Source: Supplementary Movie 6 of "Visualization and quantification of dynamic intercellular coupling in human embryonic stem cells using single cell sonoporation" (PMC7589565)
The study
The authors attach RGD-coated microbubbles to human embryonic stem cells (H9 line) in culture and fire one short ultrasound pulse (about 8 µs, 0.4 MPa). A bubble driven by the pulse opens a brief pore in the cell it sits on (sonoporation), letting in dye or calcium from the medium. They use this to study communication between cells.

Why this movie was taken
It follows calcium in one colony in which several cells carried microbubbles and were sonoporated. Cells are loaded with fura-2. In this ratiometric pseudocolour display, hue encodes the 340/380 nm ratio (an indicator of free intracellular calcium) and brightness follows the 340 nm signal; no colour bar is printed, but blue is presumably low and green to red higher. Single panel, 20x objective, 177 frames, about 3.45 s apart by the printed clock (0 to 606.97 s). The bubbles are not marked. Methods state 1 min before and 5 min after the pulse, but this clock runs longer, so the pulse time is unsure. No scale bar.

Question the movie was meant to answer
Does intracellular calcium change in the colony after sonoporation of several cells, and if so where and when?

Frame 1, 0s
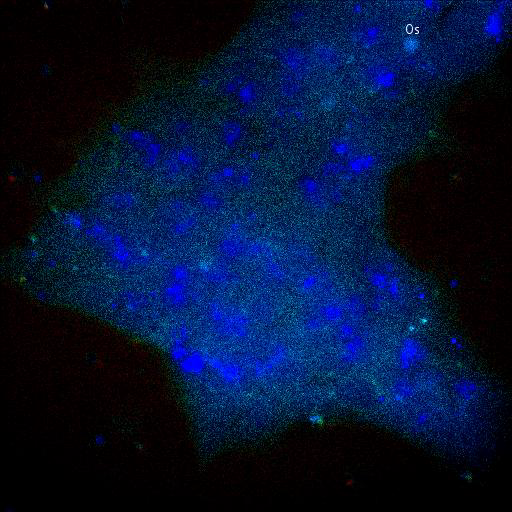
These human embryonic stem cells live as a tightly packed epithelial-like colony, here a branching sheet with smooth margins bordered by cell-free substrate. At rest such cells hold cytosolic calcium near 100 nM, more than ten-thousandfold below the medium, by pumping it out through the plasma membrane and into the endoplasmic reticulum with SERCA. A microbubble driven by the ultrasound pulse should tear a brief pore in the cell beneath it, letting calcium run down that gradient until the membrane reseals and the pumps recover. Neighbours could then respond through gap junctions, which human embryonic stem cells are known to form, passing calcium or IP3, or through ATP leaking from the wounded cell onto purinergic receptors. The experiment asks whether calcium rises stay in the targeted cells or spread.

For now the colony appears quiescent: the fura-2 ratio is low almost everywhere, with no cell or cluster clearly elevated. The scattered brighter patches also have a low ratio, so they are probably cells or compartments holding more dye, or rounded, thicker cells, rather than calcium signals. The slightly higher ratio along the thin margins is unreliable because the dye signal there is weak. Nothing yet identifies the bubble-bearing cells.

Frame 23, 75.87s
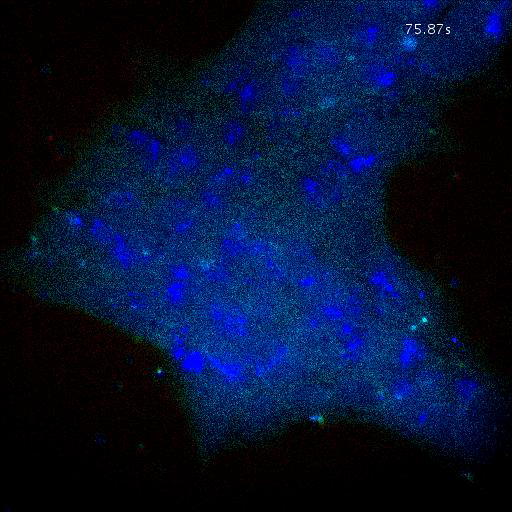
The colony stays at rest through this first 76 s. Its cells hold cytosolic calcium low and steady, with pumps matching the small resting leak, and no cell or group of neighbours shows a lasting rise in the fura-2 ratio. The low-ratio bright patches keep nearly the same places and ratio, which supports reading them as dye-rich or thicker cells or compartments rather than calcium transients. The few small higher-ratio spots were there from the start and do not spread, so they do not look like newly wounded cells.

Mouse embryonic stem cells can show spontaneous calcium oscillations, but none is evident here, though a very brief one could be missed. That gives a quiet baseline for judging later rises. A membrane pore should raise calcium within seconds, so the pulse has probably not yet been fired, even though the stated one-minute baseline has passed. A pulse that produced no detectable entry cannot be excluded.

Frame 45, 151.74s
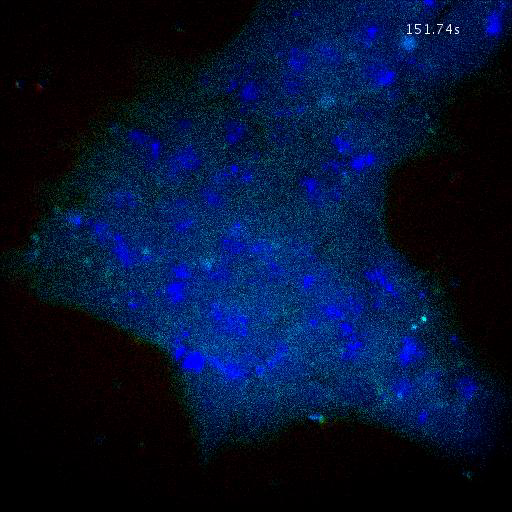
The colony remains at rest up to 152 s. Its cells keep the fura-2 ratio low and even, and no single cell, cluster or advancing front rises above the frame-to-frame noise. The dye-rich patches and the few small higher-ratio spots hold their places and roughly their level, so the spots look like fixed debris or damaged cells rather than fresh calcium entry.

A pore large enough to admit calcium should raise the ratio in its cell within seconds. In sonoporation studies of other cells, recovery commonly takes tens of seconds to minutes, so sampling this close together should catch a typical transient. The likeliest reading is still that the pulse has not been fired. A pulse that failed to open pores, or entry too brief or too small to see, remains possible. The steady baseline also argues against slow calcium loading from dye or illumination stress, so a later abrupt rise would be easier to attribute to the pulse.

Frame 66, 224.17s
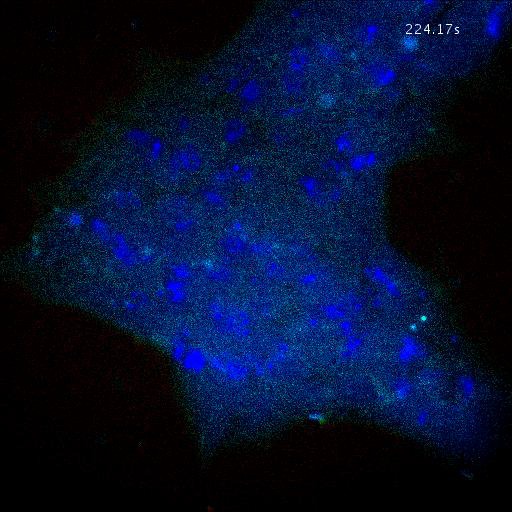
The colony still holds its resting calcium through 224 s. No cell shows a fura-2 ratio rise that outlasts the frame-to-frame flicker, and no neighbouring group brightens in sequence. Two rounded patches in the upper arm keep a slightly higher ratio than the sheet around them. Because they had it before this interval and neither climb nor recruit their neighbours, they are probably stressed or rounded cells with a higher steady calcium level, not cells newly opened by a bubble.

The sheet looks slightly dimmer without a clear change in ratio, which would fit slow bleaching or export of fura-2, though the difference is close to the noise. Gap junctions and purinergic receptors may be present, but with no trigger visible this stretch cannot test either route. If the stated five minutes of post-pulse recording applies here, the pulse would fall near 307 s, which would make all of this baseline; that timing is a guess.

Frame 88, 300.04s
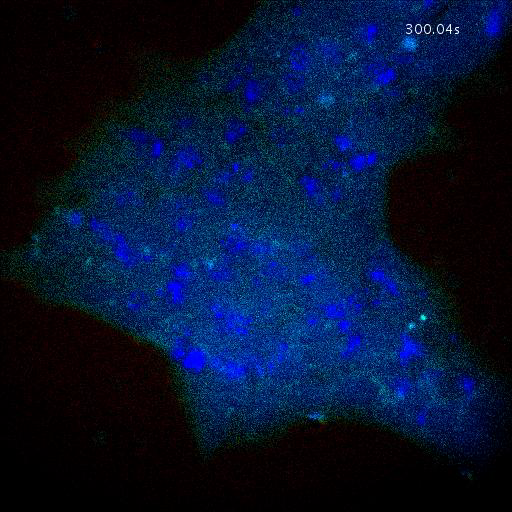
The colony is still at rest at 300 s. Its cells keep cytosolic calcium low, and no cell or group of neighbours rises above the flicker and stays there. The sheet reads marginally higher in ratio at the end, mostly in its thin, dimly loaded outer parts. That shift is diffuse, has no origin or front, and is about the size of the frame-to-frame variation, so it is probably noise or a small drift in the ratio where dye is sparse, not calcium entry. The two rounded, slightly higher-ratio patches in the upper arm and the small bright spots also hold steady.

The dimming I suggested earlier does not continue, which weakens the case for bleaching or dye export. Five minutes without a transient shows that the colony has little detectable spontaneous activity under these conditions. It still says nothing about coupling, because no cell has visibly been triggered.

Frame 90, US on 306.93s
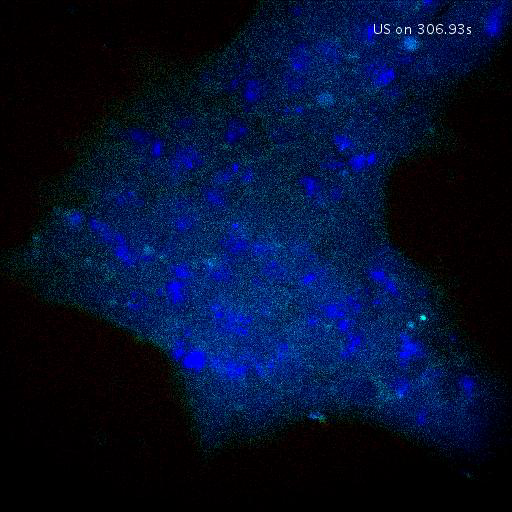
The ultrasound pulse is marked at 306.93 s, but the colony has not yet responded. Its cells still hold the low resting fura-2 ratio, and no cell, cluster or front has risen. The "US on" label confirms the earlier guess that the preceding five minutes were all baseline, so the possibility of a failed earlier pulse can be dropped.

The sheet dims slightly in this frame, but the cell-free background darkens with it, so this is probably a change in illumination or detection rather than dye escaping through pores.

The pulse lasts only about 8 µs, far shorter than the 3.45 s between frames. This image may therefore have been collected just before the bubbles were driven, or too soon afterward for entering calcium to build up and bind dye. The lack of a rise here says nothing yet about whether pores opened. If they did, directly wounded cells should rise first, as isolated points, with any coupled neighbours following.

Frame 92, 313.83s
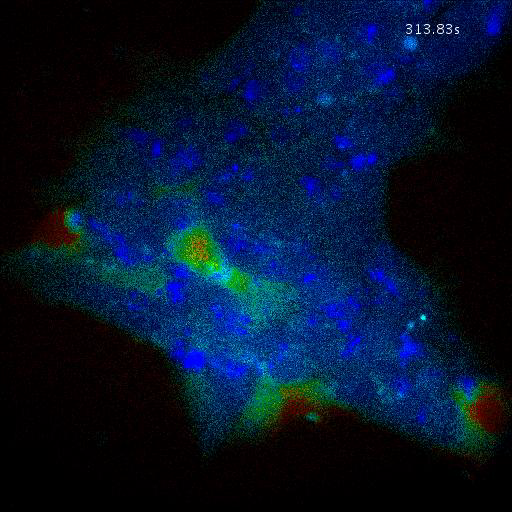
Ultrasound has opened the colony to calcium at several separate places. Within 3.45 s of the marked pulse, cells at the left tip and lower margin jump to a very high fura-2 ratio, an elongated interior patch rises moderately, more in one body than in a smaller one beside it, and the lower right tip begins to rise. These isolated, nearly simultaneous onsets fit calcium entry through pores in bubble-bearing cells, rather than one wave crossing the sheet.

By 313.83 s the interior patch and right tip have climbed further. Regions beside the interior and lower-margin sites now rise more weakly, as does a band near the left tip, while most of the upper arm stays quiet. That delayed, graded order suggests spread to neighbours, by gap-junctional calcium or IP3 or by released ATP; the movie cannot separate these, and slower direct entry remains possible.

The left tip and lower-margin cells first brighten at 340 nm by a quarter or more, as calcium-bound fura-2 should, then fall back within one frame, to about their starting brightness at the left tip and below it at the lower margin, while the ratio stays very high. They have probably begun to lose dye through their pores, making their exact ratio unreliable.

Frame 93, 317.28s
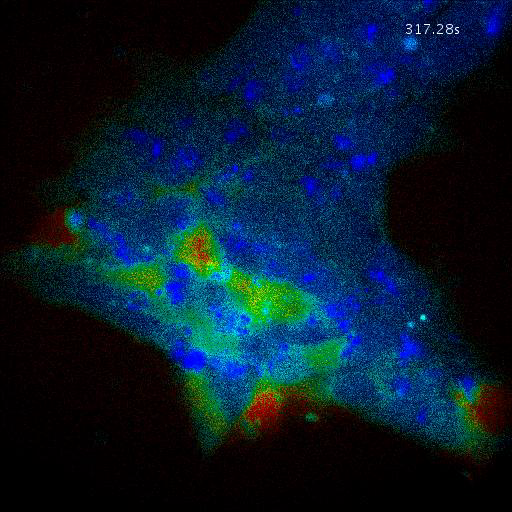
The calcium response is now spreading into the sheet between the wounded sites. The cells beside the interior site and the band toward the left tip, both only weakly raised 3.45 s ago, now reach a moderately high fura-2 ratio. At the lower margin, the neighbour of the first-hit region climbs from moderate to very high, and the adjoining spur rises too. Cells between these sites begin a weaker rise.

The interior source cell climbs further while its neighbours rise, so it is not being visibly drained by them. An open pore could keep refilling it, however, so calcium passing from cell to cell is not excluded. IP3-driven release from the neighbours' own endoplasmic reticulum probably amplifies the signal. A moderate patch inward of the lower margin is separated from that site by a weaker zone, which could reflect diffusing ATP or uneven cell sensitivity; gap junctions remain possible.

The first-hit lower-margin region dims further at high ratio, supporting dye loss through unsealed pores. The upper arm remains quiet, so the spread is still local.

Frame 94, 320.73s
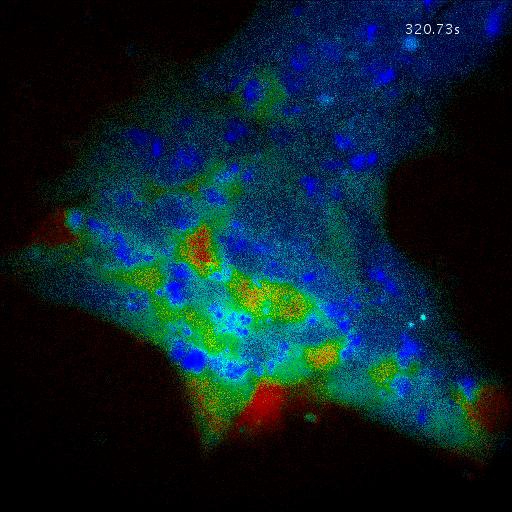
The calcium response now reaches well beyond the wounded sites, and late-responding cells are amplifying it. The patch inward of the lower margin climbs to about the ratio of the cells beside the interior source, though still well below the source itself, and the weakly raised cells between the left band and lower margin become clearly elevated. A cell group toward the right tip goes from barely raised to moderately high within 3.45 s. Such large, delayed rises are hard to explain by dilution of calcium from the wounded cells, and probably reflect IP3-driven store release in each responder.

The sheet above the interior source also rises, and a separate patch in the upper arm responds moderately across much weaker cells, ending that arm's quiet. This skipping would fit diffusing ATP with uneven receptor sensitivity. However, in the same study's recordings of sparse cells, a sonoporated cell did not recruit cells separated from it by a gap, so IP3 crossing gap junctions below release threshold is at least as likely. Late direct entry remains possible.

No elevated site has clearly recovered: the interior source stays high, and the lower-margin neighbour becomes almost uniformly very high. The left tip dims at high ratio, consistent with continuing dye loss.

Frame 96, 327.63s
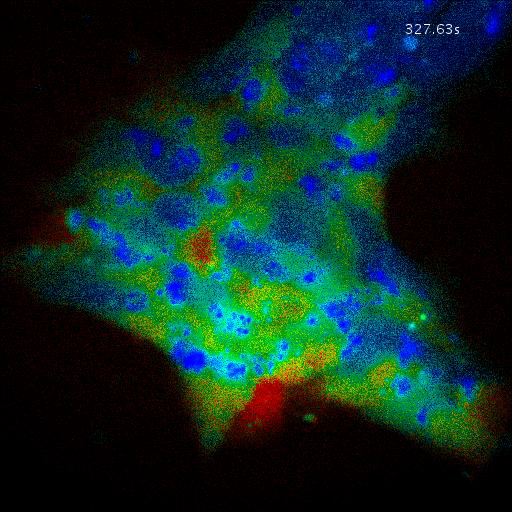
The response has spread as a wave over about two-thirds of the sheet, now moving into its upper part and the base of the upper arm. Cells beside the concave right margin, and a group just above them, go from near rest to moderate and then to clearly high fura-2 ratio within 6.9 s. The sheet above the interior source rises broadly, and a fainter patch appears farther up the arm, whose far end stays low. This outward order, about 20 s after the pulse, makes late direct entry through pores unlikely for these distant cells.

Low-ratio areas persist among responders, so recruitment is uneven. That would fit differences in ATP receptors, IP3 supply or gap-junction coupling, and the movie cannot separate these.

The patch inward of the lower margin holds its level, and the cell between it and the lower-margin site climbs steeply. Only the right tip begins to turn down from its very high ratio, perhaps as pores close, though it is losing 340 nm signal too. The interior source and first-hit margin cells stay high, consistent with continued entry or incomplete resealing.

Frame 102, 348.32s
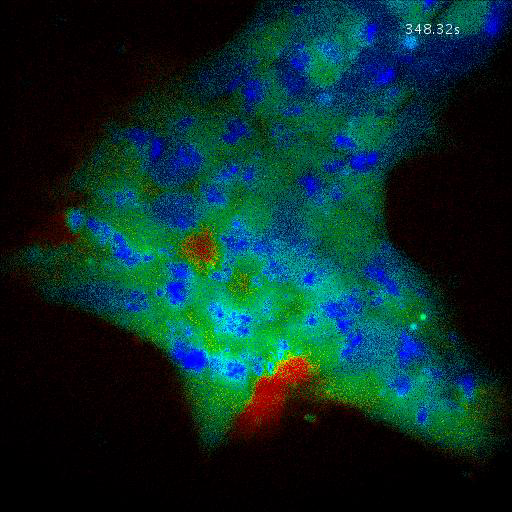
The colony now splits into cells that are clearing calcium and a few that cannot, while the wave's weakening front reaches the far upper arm. Cells midway along that arm climb steadily from about 331 s, and a patch near its far end follows from about 338–345 s, 30–40 s after the pulse. They reach only a moderate fura-2 ratio, as expected if ATP or IP3 is diluted or used up with distance. The outer flank of the arm, beyond the concave margin, shows almost no rise, so the wave fails there.

Behind the front, the patch inward of the lower margin, the upper sheet and the concave-margin cells fall over 10–20 s and are still falling, probably as stores empty and SERCA and plasma-membrane pumps work. The right tip falls too, suggesting its cells resealed or were only briefly opened.

The interior source and left tip stay very high, consistent with unsealed pores. An inward cell bordering the lower-margin site also goes against the trend: it climbs steadily to the top of the range while the patch just beyond it recovers, suggesting continuing calcium supply or delayed injury there. Two rounded interior areas still barely respond.

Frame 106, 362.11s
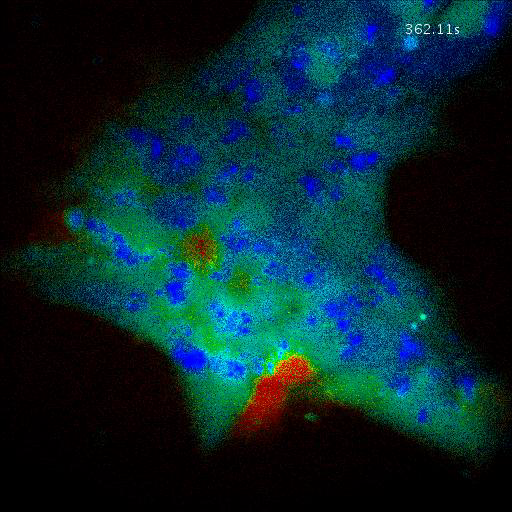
The colony is now mostly recovering. Cells across the sheet fall together toward a lower fura-2 ratio, including those beside the concave margin and midway up the arm that responded late. The decline is smooth, over about 14 s, with no second wave or oscillation, as expected if IP3 release has subsided and SERCA and plasma-membrane pumps outpace the remaining leak. Many cells still sit above rest, especially between the left tip and the lower margin, and a small patch at the far end of the arm holds its moderate level.

The damaged sites do not follow. The left tip and lower-margin cells stay very high, and the interior source eases only slightly, so continued calcium entry or failing pumps remains likely. The lower-margin high region keeps a sharp edge while adjoining cells recover. Those neighbours may clear calcium as fast as it arrives, or sustained high calcium may have closed connexin channels, as known in other cells; this movie does not test that.

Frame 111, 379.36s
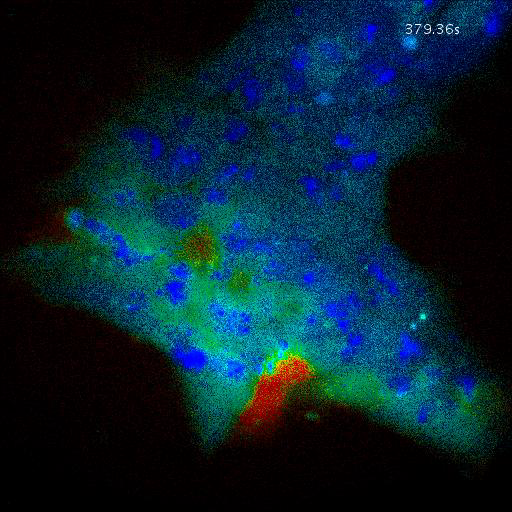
The colony continues to recover, and distance from the wounds now shows in how fully cells clear calcium. Cells in the upper arm, including the small far-end patch that had been holding its level, fall smoothly over about 17 s toward the resting fura-2 ratio. They responded last but rose least, so SERCA and plasma-membrane pumps had less calcium to remove. Cells between the left tip, interior source and lower margin, and along the margin toward the right tip, also decline but stay clearly raised. Besides their larger initial load, they may still receive calcium, IP3 or ATP from leaking neighbours.

The interior source eases slowly as its highest-ratio core fades. Its dye keeps draining faster than in neighbouring cells, which points to an open pore, so the lower ratio need not mean recovery; light from surrounding cells weighs more as its own dye goes. A smaller raised spot beside it, which rose in the first frame after the pulse, persists but holds its dye, so it is probably a second wounded cell with a smaller or closed pore. The left tip and lower-margin cells remain very high without spreading, so lasting calcium overload stays local.

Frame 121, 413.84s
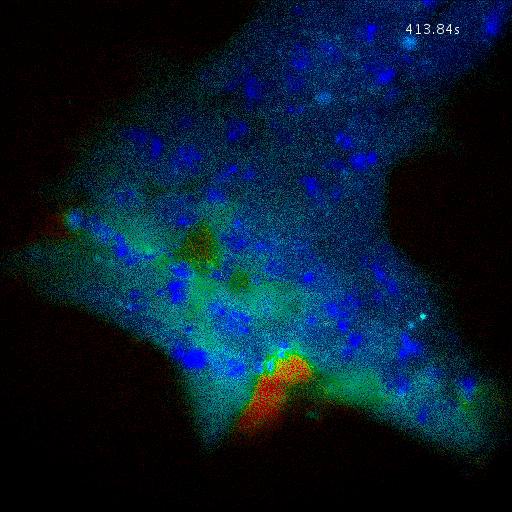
The colony's clearance has slowed into a tail, and the calcium still held above rest is concentrated around the wounds. Cells in the upper arm and upper sheet now approach their resting fura-2 ratio, while those between the left tip, interior source and lower margin fall only slightly in 34 s and stay moderately raised, as does the strip running from the lower-margin site toward the right tip. A fast fall followed by a slow one suggests that pumps are now nearly balanced by a residual influx, perhaps through store-operated channels opened by emptied ER, or by lingering ATP or calcium supplied by leaking neighbours.

The interior source keeps easing, but it loses about a fifth of its remaining 340 nm signal, while neighbours lose only a few per cent. Continued leakage explains this better than resealing. Its companion spot dims only a little. The lower-margin cells, previously almost fixed at the top of the range, begin to ease slightly at their inward end, so some control may be returning there. Their outer part remains very high, and the left tip eases slightly with little dye left; neither recruits neighbours.

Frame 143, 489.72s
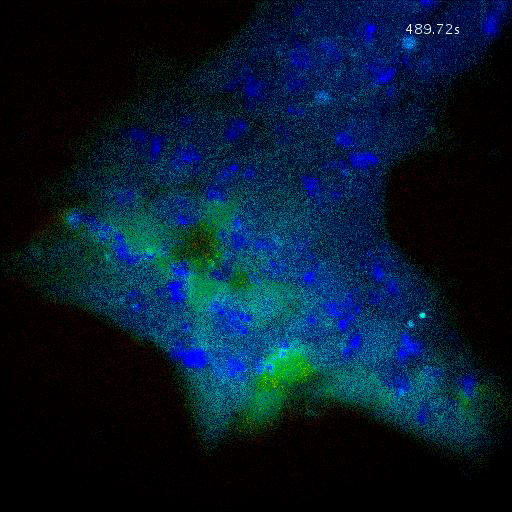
The lower-margin cells, which had kept the highest fura-2 ratio for over a minute, now regain control of their calcium. They change little until about 438 s, then fall steeply to a moderately high ratio by about 476 s, and more slowly after that. The outer part catches up with the inward end and overtakes it. The first-hit region beside them falls over the same interval and regains a little 340 nm signal, so resealing or reduced inflow there probably lets the pumps win. Because fura-2 saturates at micromolar calcium, the true decline may have begun earlier. These cells still hold dye, which argues against an unsealed pore and weakens my suggestion of failing pumps or lethal overload.

The strip running from this site toward the right tip, nearly level before, starts clearing at the same time. That fits neighbours having been kept raised by supply from the wound, whether calcium, IP3 or ATP.

The left tip also loses its very high ratio over much the same interval, though so little dye remains that recovery is uncertain. The dim interior source and its companion spot recover little, and cells around them stay raised, with a patch just above edging higher. A slow local leak or sustained signalling probably continues there, while the upper arm stays near rest without a new wave.

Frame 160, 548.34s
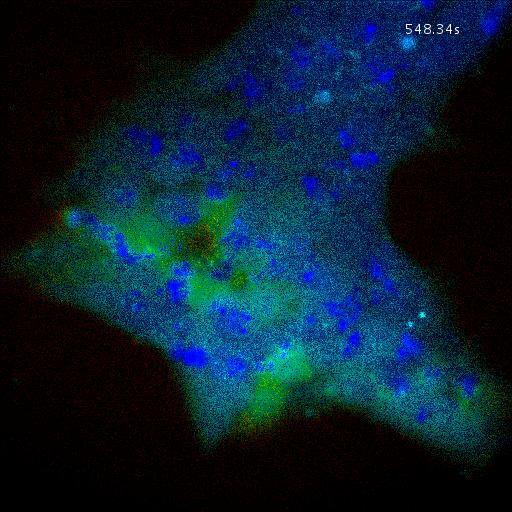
The colony's two main wound areas now diverge. At the lower margin, the inward cells keep pumping calcium out, and their fura-2 ratio falls from high to moderate, mostly by about 517 s and more slowly after that. The adjoining outer part stops falling and holds a steady raised level, so it ends higher. A small persistent leak on that side balanced by pumping, with limited exchange across the boundary, would fit.

Around the interior source, calcium is slowly building. The patch just above it, those beside it, more weakly those below, and a small group near the companion spot rise over tens of seconds, far slower than the first wave. The source stays high, and its dye loss levels off with little left, so whether it has resealed can no longer be judged. Its neighbours may be receiving calcium or ATP, or have store-operated entry or delayed injury. The dim sheet near the left tip also rises, but the background shifts slightly at the end, so that is less certain. The upper arm stays near rest, so no new wave has started.

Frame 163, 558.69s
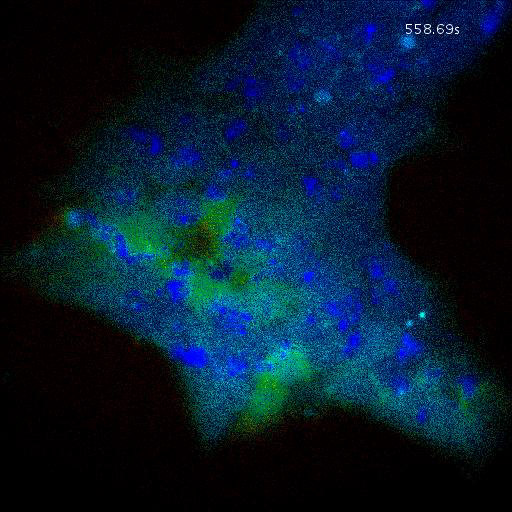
The colony holds an uneven steady state over these 10 s. Its wounded neighbourhoods keep calcium above rest, while the upper arm stays near its resting fura-2 ratio. The cells above, beside and below the interior source remain raised but neither climb clearly nor recruit the next cells out, so the slow build-up described earlier has paused or is too slow to resolve here. Pumping by SERCA and the plasma membrane probably almost matches a continuing local influx, whether from the leaky source, store-operated channels or lingering ATP.

The source's core looks darker and slightly lower in ratio at the end, but the sheet and cell-free background darken too, so this is not good evidence of resealing. Its companion spot persists. At the lower margin, the outer cells stay higher than the inward ones with the boundary between them unchanged, which still fits a local leak and limited exchange. The dim sheet near the left tip does not keep rising, so its earlier increase remains doubtful.

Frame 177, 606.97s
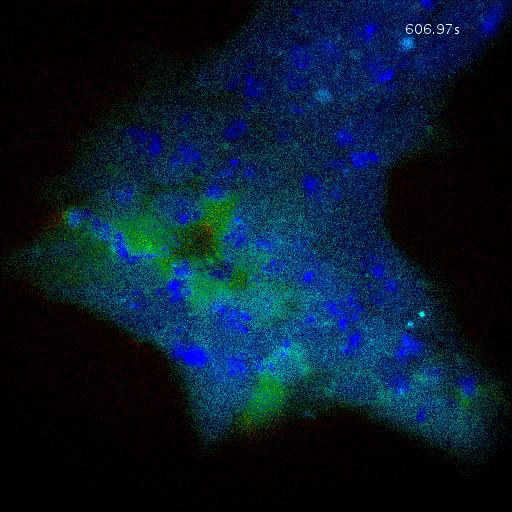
Five minutes after the pulse, the colony ends with most of its cells near rest and a few wounded neighbourhoods still holding calcium high. The inward cells of the lower margin keep clearing, and their fura-2 ratio slides gradually from moderate toward that of the surrounding sheet. The outer cells hold steady and clearly higher, so the contrast across their shared boundary sharpens, as expected if a leak persists on the outer side with little exchange between them.

The interior source keeps a high ratio and little dye, so a lasting pore is likely but its resealing cannot be judged. The patch just above it and the cells beside it go on climbing slowly over these 48 s, while those below stay level. This looks like local loading from a leak or store-operated entry rather than a new wave. The dim sheet near the left tip barely changes.

Overall, calcium rose first at scattered sites, then spread over about four-fifths of the sheet within about 40 s and mostly cleared. Whether gap junctions or ATP carried the wave remains unresolved without blocking either route.

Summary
Human embryonic stem cells keep cytosolic calcium far below that of the medium, so a membrane pore lets calcium in, and signals to neighbours can extend the response. From 0 to 306.93 s the colony stayed quiet. Within 3.45 s of the marked pulse, calcium rose at separate sites (left tip, interior, lower margin, right tip), as expected if bubbles had opened pores there; the margin sites brightened, then lost dye. By 317–328 s neighbouring cells and about two-thirds of the sheet had responded, and by about 345 s a weaker front reached the far upper arm, though its outer flank hardly rose. The delay, and strong rises far from the wounds, suggest signalling between cells, probably amplified by store release.

Most cells then cleared calcium, presumably by pumping, fast until about 380 s and more slowly afterward. The lower-margin cells stayed near the top of the range until about 438 s, then recovered partly, and the strip beside them began clearing at the same time. The interior source lost most of its dye by about 500 s and remained high, and its neighbours above and beside it were still slowly rising at the end.

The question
Yes: calcium changes in both the first-hit sites and the wider colony. The movie answers whether, where and when clearly, but the cause only partly. The quiet baseline (0–300.04 s), the first rises just after 306.93 s, and the 313.83–348.32 s frames show onset at scattered sites and outward spread within about 40 s. The 413.84 s and 606.97 s frames show broad recovery with persistent local elevation. Because the bubbles are unmarked, directly sonoporated cells are inferred from timing and dye loss. In the same study's recordings of sparse cells, cells separated from the sonoporated one stayed at rest, so a direct ultrasound effect on bubble-free cells is unlikely and contact seems to matter. ATP is not excluded, because one cell's release could be too dilute across a gap; without blockers the movie cannot separate it from gap junctions.

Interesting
1. Cells above and beside the interior source recovered partly, then rose slowly again, from about 440 s just above it and about 490 s beside it, and were still climbing at 606.97 s, without a new wave. A leaking neighbour, store-operated entry or delayed injury could sustain this. The rise is fairly certain, its cause is not. Propidium iodide, store-operated channel blockers and apyrase could test it.

2. Rounded low-ratio areas and bright patches persisted among strong responders at 327.63 s. The areas may be cells lacking receptors, coupling or releasable stores. The patches may hold dye shielded from cytosolic calcium, or incompletely hydrolysed fura-2. I am moderately sure the difference is real. ATP, then ionomycin, with membrane and nuclear labels, could distinguish these.

3. The lower-margin cells recovered late and steeply, leaving a lasting boundary between inner and outer parts, and the neighbouring strip cleared only once they did. Delayed resealing that ends a supply to neighbours is plausible, with junction closure at the boundary, though fura-2 saturation may hide the true onset. A low-affinity calcium dye and dye-transfer or photobleaching-recovery measurements across the boundary would test this.

